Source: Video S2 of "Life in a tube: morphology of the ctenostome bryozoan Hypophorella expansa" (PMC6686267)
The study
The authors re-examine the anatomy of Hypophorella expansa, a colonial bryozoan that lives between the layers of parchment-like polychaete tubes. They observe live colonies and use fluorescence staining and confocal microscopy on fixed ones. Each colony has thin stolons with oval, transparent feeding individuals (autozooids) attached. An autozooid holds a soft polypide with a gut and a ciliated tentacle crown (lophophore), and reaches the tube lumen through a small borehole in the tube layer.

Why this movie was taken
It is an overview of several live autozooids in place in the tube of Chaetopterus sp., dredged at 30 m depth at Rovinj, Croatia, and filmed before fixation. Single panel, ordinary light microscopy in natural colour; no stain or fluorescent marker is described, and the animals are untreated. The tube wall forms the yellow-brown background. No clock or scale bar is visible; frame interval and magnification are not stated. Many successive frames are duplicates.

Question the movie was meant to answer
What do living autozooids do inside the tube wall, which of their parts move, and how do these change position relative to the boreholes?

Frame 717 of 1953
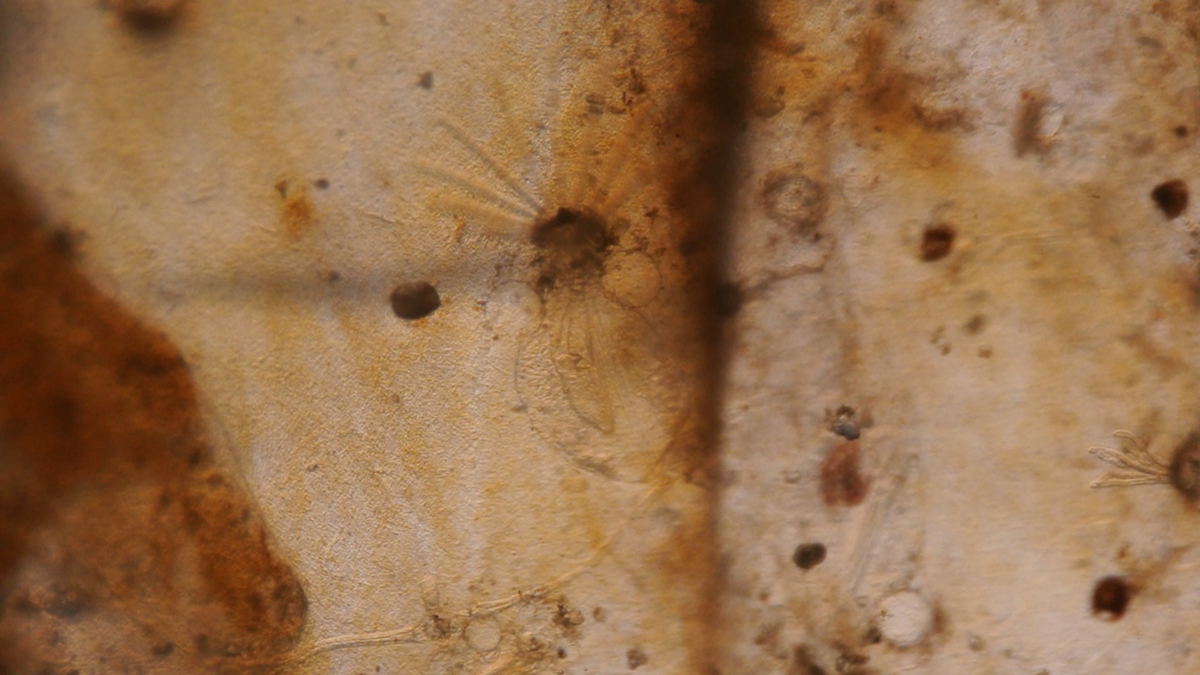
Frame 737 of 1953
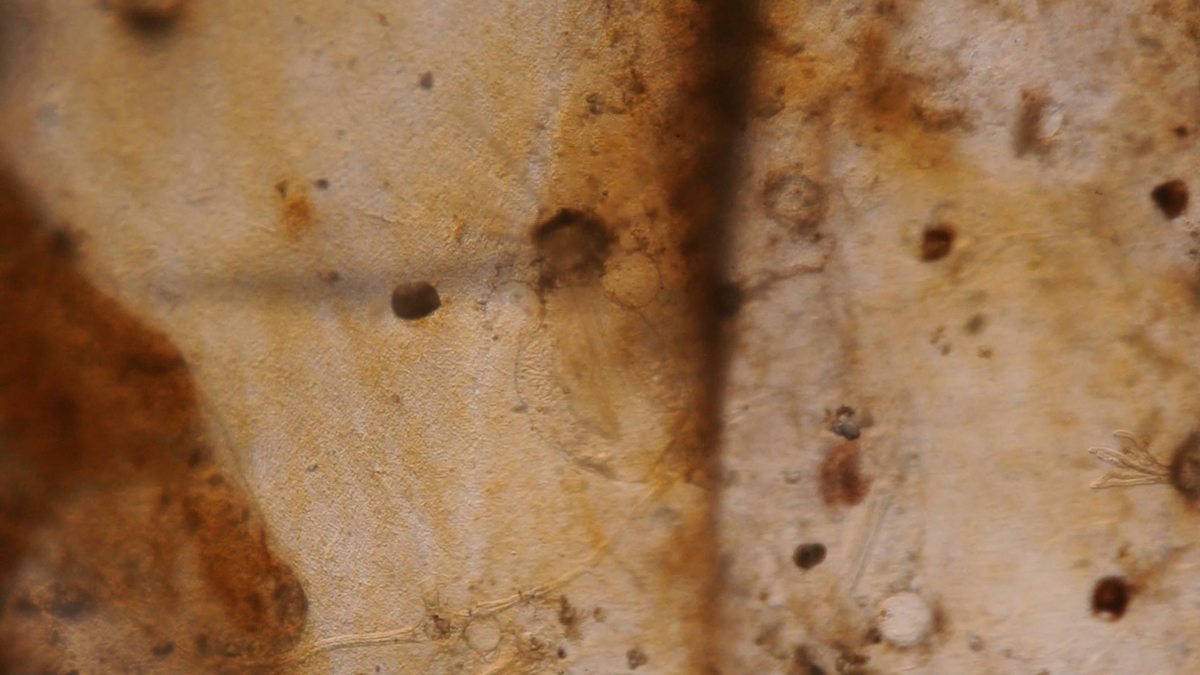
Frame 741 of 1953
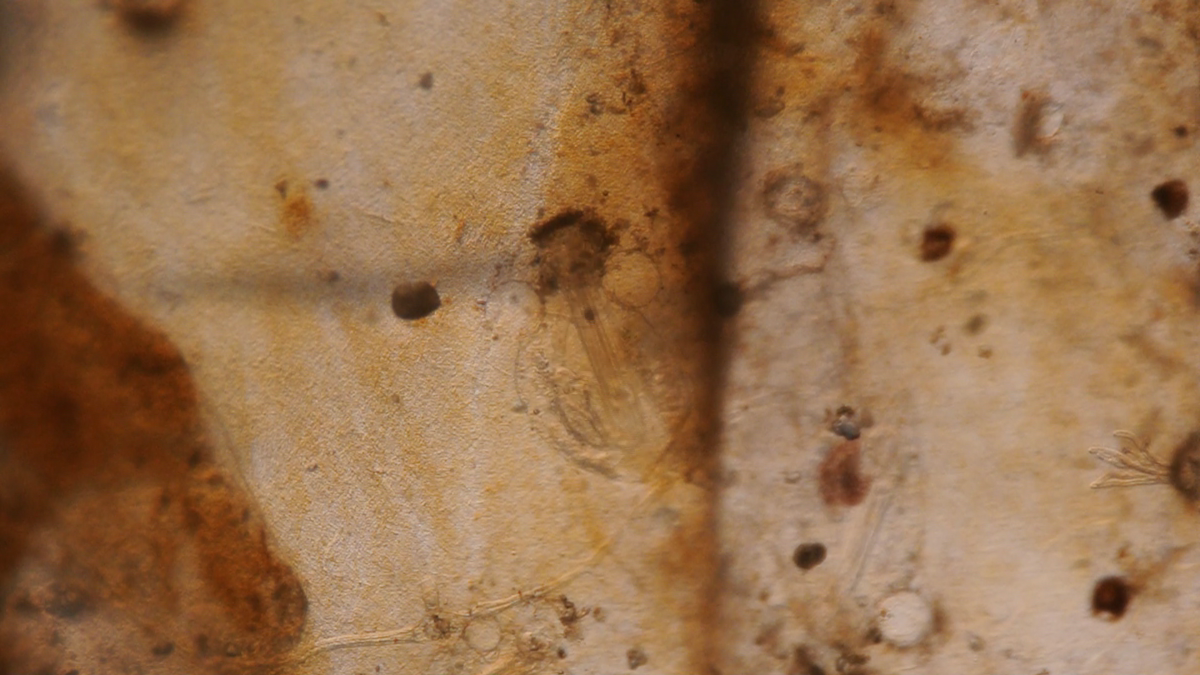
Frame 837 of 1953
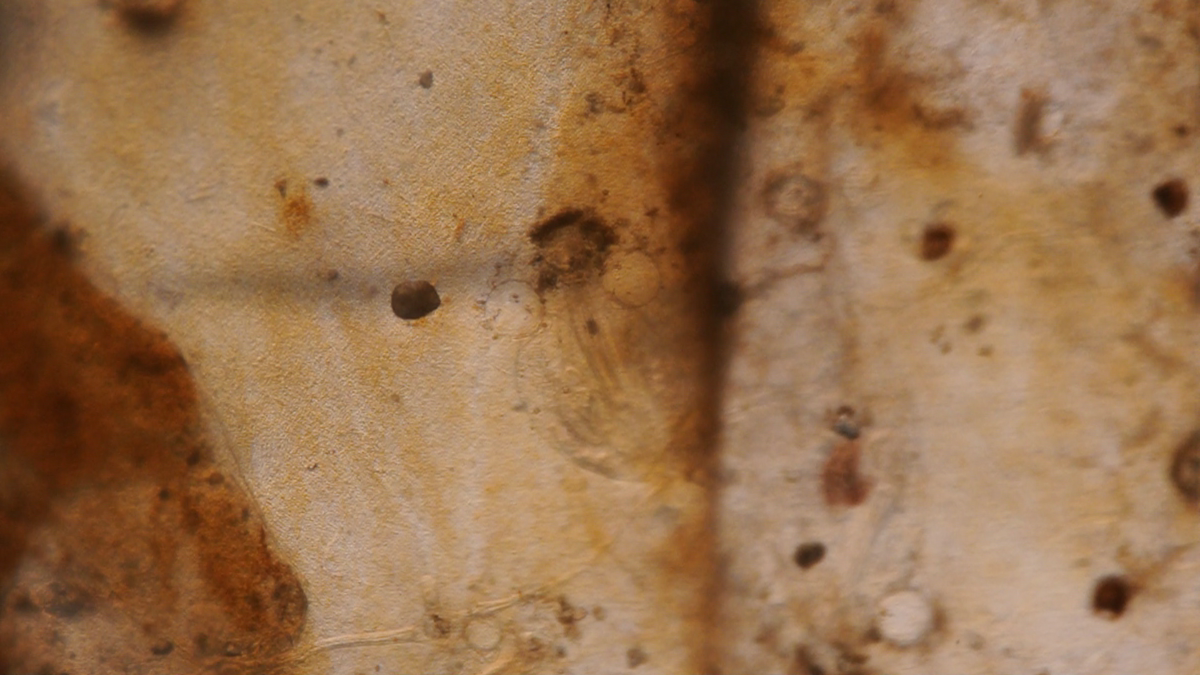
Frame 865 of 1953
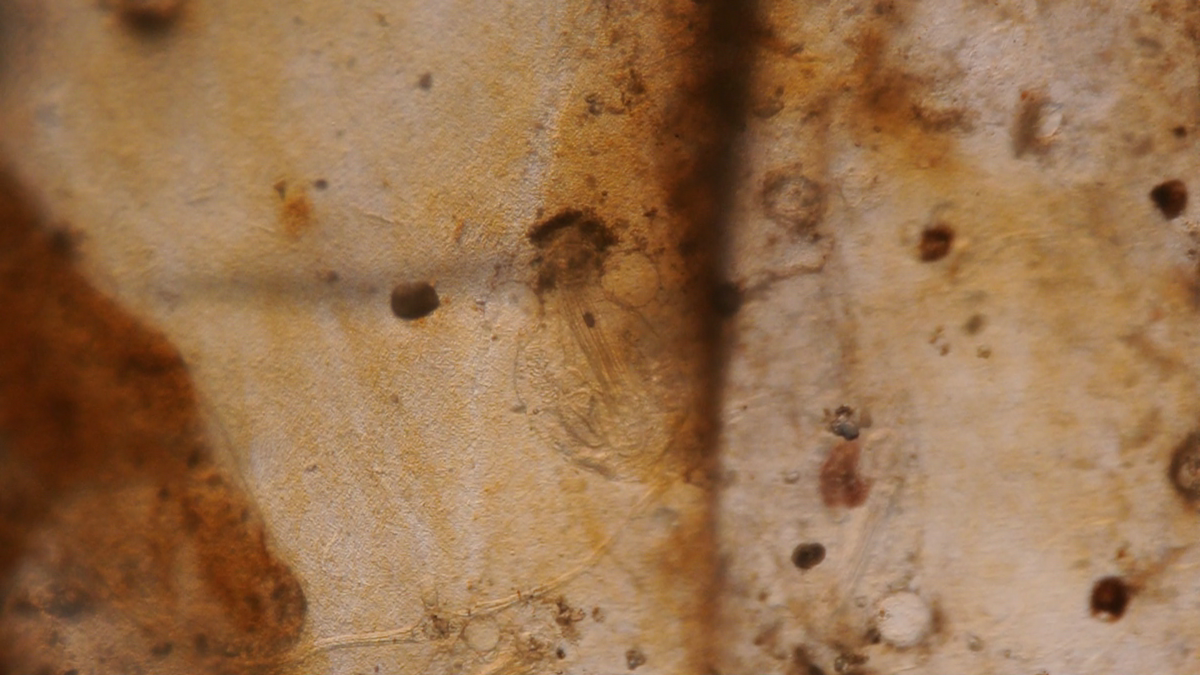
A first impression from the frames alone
Two crowns withdraw within a few frames of each other after hundreds of quiet frames, while the third polypide does not react. The central crown snaps in at about 733-741 and the neighbour begins to withdraw at about 741-745, then goes in stepwise until its tips are lost by 837. Both had been out for hundreds of frames, so chance is possible but not the most attractive reading. The tube does not shift and the third polypide does not jerk, so a general knock is not supported. A shared water-borne stimulus, a signal between zooids through the stolon, or a water pulse from the first withdrawal could each explain it (inference). In other bryozoans some colonies spread withdrawal between zooids, but it has not been shown here.

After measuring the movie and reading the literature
Two bryozoan crowns withdraw almost together, once
In one event in one recording, two tube-dwelling bryozoan zooids pulled in their tentacle crowns about 4-12 frames apart while the tube wall stayed still, and the drift of nearby specks changed as the first crown withdrew, so the second may have felt moving water, but the cause is untested and chance is possible.

This is one paired withdrawal, in one movie. No deciding test could be run, and the only repeat test came out negative: in S4, 105 large local events showed no synchrony beyond shuffling, though no verified withdrawals were among those viewed. S3 shows one zooid.

The timing itself is seen. The central crown is out at frame 733, mostly in at 737 and in at 741; the neighbour is unchanged at 741 and half in at 745. The onset delay is about 4-12 frames. The central crown had been out for about 440 frames, the neighbour's since the start. The neighbour then went in by stages, with a pause until 781; its last tips fade into a focus change.

The tube shifted at most 0.05 pixel per step and refocusing begins only near 785. That argues against a visible knock but not a faint vibration in the water.

The third polypide is a poor control. It did not jerk here, although the measure catches its jerks at 161, 189, 1129 and 1169. But comparison with Fig. 1 suggests it was already retracted (inference), so its silence does not show selectivity.

The change map also shows a small unidentified structure moving in the same step as the central crown and relaxing slowly, with the tube and stolon between them still. Three drifting specks were tracked. Two made their largest step at 741 (8.97 px against an earlier maximum of 4.54; 2.71 against 2.24). The third, on the neighbour's side of the field, did not (1.18, equalled or exceeded in 17 of 43 earlier steps). All three lost their sideways drift by 745. So water movement changed as the first crown withdrew, before or while the neighbour began. That the neighbour responded to it is untested, and the missing jump in the third speck speaks against a strong pulse there.

I favour a shared water or mechanical cause at about 50%, chance at about 25%, a stolon signal at about 15%. Pore rosettes are supposed to serve communication, but no connection between these two zooids is visible. A simple count gives 2.7% for such closeness, overstated because the event was chosen afterwards.

The paper says only that the video shows retraction and protrusion; Figs 1, 2 and 7 show no such timing. Opened literature is anatomical and treats interzooidal nerves as unsettled. This is a sound observation of one coincidence with no established mechanism. Fast filming with tracer particles and repeated touch, stolons intact and cut, would decide.

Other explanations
1. Chance, about 25%. One withdrawal each; the neighbour falling within two steps of the central one is about 5 of 184 steps (2.7%) in the time up to 733, but the event was chosen afterwards. For: zooids also jerk alone (third polypide 1129, 1169), S4 shows no synchrony. Against: the third mover and the flow change, though these may follow from the first withdrawal alone and say nothing of the second.
2. Signal through the stolon, about 15%. For: order and short delay; pore plates join units. Against: no connection between these two zooids is visible; no stolon nerve in the passages read.
3. General knock or operator contact, about 10%. Against: shift at most 0.05 px; refocusing jitter starts near 785. A faint water vibration would not show.
4. Focus or splice artefact, under 1%: background change is at baseline at 733-749.
The third polypide is not a valid negative control: it looks already retracted, with no crown to withdraw (compare Fig. 1A,C; inference).

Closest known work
Nearest opened: PMC6686267 - same movie and species; reports retraction and protrusion, not relative timing. What is left as new is only the timing of this one pair and the speck movement.
PMC10127044 (passages opened): Hiller's plexus is called the only known interzooidal nervous connection and unverified by recent immunostaining; tubulin signal in interzooidal pores only in Electra posidoniae. Anatomy, no behaviour.
PMC4607107 (passages opened): tentacle sheath nerves 'probably act in interzooidal communication'; serotonin signal in pore plates of Cellaria. Anatomy.
PMC5012098 (passages opened): polypide nerves of stolonate Amathia gracilis; no neighbour response in the passages found.
Spreading withdrawal with electrical recordings in Membranipora and Electra (1970s) is recalled from memory only; search did not find it.

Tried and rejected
Tube shift, whole and patchwise (none). Splice or focus jump (none at 733-749). Whole-field change map (found the lower structure). Tissue traction between central zooid and that structure: tube and stolon between did not move. A second coupled episode (third polypide jerk at 161 then small neighbour flick at 165; jerk at 189 while the central body was stirring from 185): small, with debris drifting past the neighbour, so not counted. S4 synchrony: none. My first crude reading that the speck near (1097,193) jumped 2 px at 737 failed on retracking. A fourth candidate at (65,664) could not be tracked reliably.

